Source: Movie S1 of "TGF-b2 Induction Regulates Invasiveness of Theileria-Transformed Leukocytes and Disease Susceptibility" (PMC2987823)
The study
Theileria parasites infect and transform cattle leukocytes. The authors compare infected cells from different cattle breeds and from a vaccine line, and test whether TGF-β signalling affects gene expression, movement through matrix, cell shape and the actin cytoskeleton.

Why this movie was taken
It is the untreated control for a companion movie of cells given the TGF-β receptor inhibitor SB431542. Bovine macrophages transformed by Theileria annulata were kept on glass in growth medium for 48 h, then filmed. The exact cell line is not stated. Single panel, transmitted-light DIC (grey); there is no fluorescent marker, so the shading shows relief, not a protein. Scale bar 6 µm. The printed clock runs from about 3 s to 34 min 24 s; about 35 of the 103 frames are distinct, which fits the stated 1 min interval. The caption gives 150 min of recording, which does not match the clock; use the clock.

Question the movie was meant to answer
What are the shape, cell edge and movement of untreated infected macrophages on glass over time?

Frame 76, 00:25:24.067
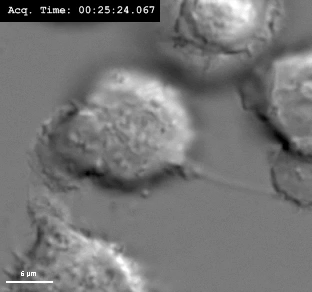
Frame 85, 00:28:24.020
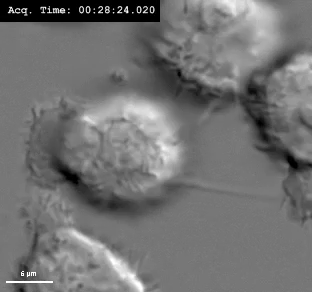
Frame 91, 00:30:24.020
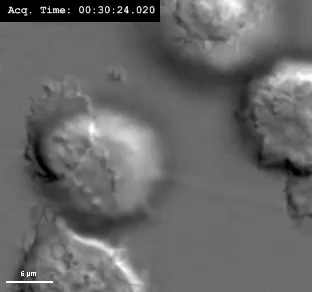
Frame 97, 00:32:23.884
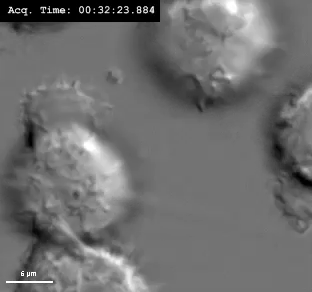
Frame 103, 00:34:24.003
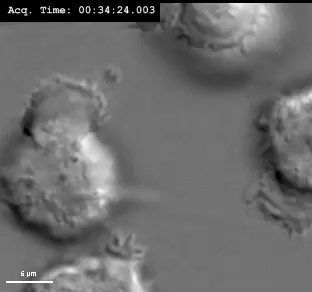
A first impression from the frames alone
The body slides past its own anchored lamella, so the former front ends beside or behind it and the new leading side has no visible lamella. Seen: between 28:24 and 34:24 the body moves about 8 µm while the outer lamella stays almost in place. The body does not stop at the lamella. It ends beyond and to the side of it, with a pinched neck between them, and its leading margin is rounded with only short spikes. Inference: the notes' explanation (myosin II pulling the body toward an adherent front) can bring the body up to its anchor but cannot easily carry it past. Something else must supply traction: adhesion under the body, pressure-driven or bleb-like advance, or pull from the lowest cell. The lamella may have changed role from engine to anchor or tail. This could be a switch between lamellipodial and rounded movement in one transformed leukocyte.

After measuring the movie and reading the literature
One macrophage's body swings past its front sheet
In one parasite-transformed macrophage the round body swung about 8 µm and ended beside and beyond its thin front sheet, which first grew to a new side and then stayed nearly still; what pushed or pulled the body is not known.

What cannot be tested comes first. DIC shows neither force nor adhesion, one cell is in full view, and no other movie is a fair repeat. Cause is therefore open.

What is seen: between frames 86 and 103 the central macrophage's body moves 8.3 µm after drift correction. Its margin ends 2-3 µm beyond the lamella's left edge in the last three images (98, 101, 103), the only ones of 14 tested where it does so. The picture edge cuts the last two. The leading side is rounded with short ridges and no visible spread sheet, although a lamella on that shaded side is visible at frame 41. A narrow or hidden sheet remains possible.

The lamella behaves in two phases. From 86 to 92 it gains 21 µm2 on bare glass to the north; from 92 to 103 it gains only 5.5 and loses 1.3, while the body moves a further 5.5 µm. The first reader's 'almost in place' is therefore wrong for the first two minutes and right for the last four. The lower part is overrun by the body.

The same cell makes two smaller swings earlier, the lamella's bearing running 177, 217, 142 and 204 degrees at frames 2, 17, 59 and 80. Neither carries the body past the sheet. So passing is 1 of 3 swings in 1 cell.

A control went against my own first reading. If the sheet's footprint is fixed and the body merely covers and uncovers it, the bearing still turns from 158 to 86 degrees and matches the observed values within 2 degrees from frame 92. Bearing, centroid shift and constant spacing thus do not prove steering or a hinge. New sheet on bare glass is the firm evidence for remodelling.

Pull along the neck cannot by itself carry the body sideways and beyond, so another force is a fair inference. The neighbour is a serious candidate: the two lamellae meet near frames 74-86, the body covers its front from 92, a bright strand reaches the body at 95-101, and its front has changed side by 103. Hemocyte collisions show related repolarisation. Yet the last swing starts before body contact, and two of three occur without that neighbour. A switch to rounded movement is not shown: no expanding bleb is seen, and the movie ends too soon.

S2 lacks a large lamella, S3 is in collagen, S4 is static. The source paper's figure for this movie measures lamellipodium size only. The nearest paper describes persistent 2D lamellipodia and rounded 3D invasion. A real but single event of modest interest.

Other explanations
(1) Neighbour contributes by pull or collision repolarisation (about 30%; may act together with the above). For: lamellae nearly touch or touch at 74-86; the body covers the site of the neighbour's lamella from 92; a bright neighbour edge/strand runs to or under the body at 95-101; by 103 the neighbour's NW lamella is gone and a new one lies NE. The only swing that passes the lamella is the only one with this contact. Against: 2 of 3 swings occur with that neighbour separated, and the last begins by 86-89, before body contact.
(2) Switch to rounded or bleb-like movement, lamella as anchor or tail (about 10%). For: rounded leading margin; lamella nearly still in 92-103; the cell in S3 blebs. Against: no bleb seen expanding at this margin (1 min sampling cannot resolve blebs), lamella grows in 86-92, and the movie ends before onward travel.
(3) Hidden lamella at or under the leading margin (about 10%; overlaps the others): untestable in DIC with shadow and picture edge.
(4) Drift, focus or common flow (under 5%): debris is stable. Neighbour steps did not correlate with body steps (rho -0.11, -0.04), but the upper-left position did anticorrelate (rho -0.67) as a slow trend; crude segmentation, no positive control.

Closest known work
Nearest: PMC3782453 (opened, passages): same cell type; persistent lamellipodia in 2D, rounded invasion in 3D by filopodia then blebs, neck, polarity switching in tunnels. Left as new: one cell on glass whose body swings beyond a nearly still lamella.
PMC3953445 (opened, passages): calls lamellipodia the driving structures in 2D; measures paths and lamellipodium size, not body against lamella.
PMC4398973 (opened, passages): colliding fly hemocytes link lamellae by an actin fibre, retract and repolarise. Similar to the neighbour's front changing side; differs because our body moves onto the neighbour's former front.
PMC10449835 (opened, passages): keratocyte mode switching and asymmetry in turning; no overtaking of the front.
PMC2808253 (abstract only): nocodazole-treated T cells lose a stable front and bleb.

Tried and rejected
Automatic body segmentation merged neighbours and lamella; replaced by hand outlines. Wide-window debris matching jumped; the tight window still fails at 71-83, where drift was interpolated. My first claim that turning and constant spacing show a pivot was weakened by the fixed-footprint control (that footprint is the union of frames 86 and 103, so it includes the new growth). My claim that the lamella does not stay in place holds only for 86-92. x-correlations (0.99 before, -0.99 after frame 86) use trending or only 7 points and visible centroids, so are not evidence of mechanism. Common motion: no step correlation but a slow UL trend. S4 body, patch and matrix shift together within 2 px. Seven searches gave nothing closer.

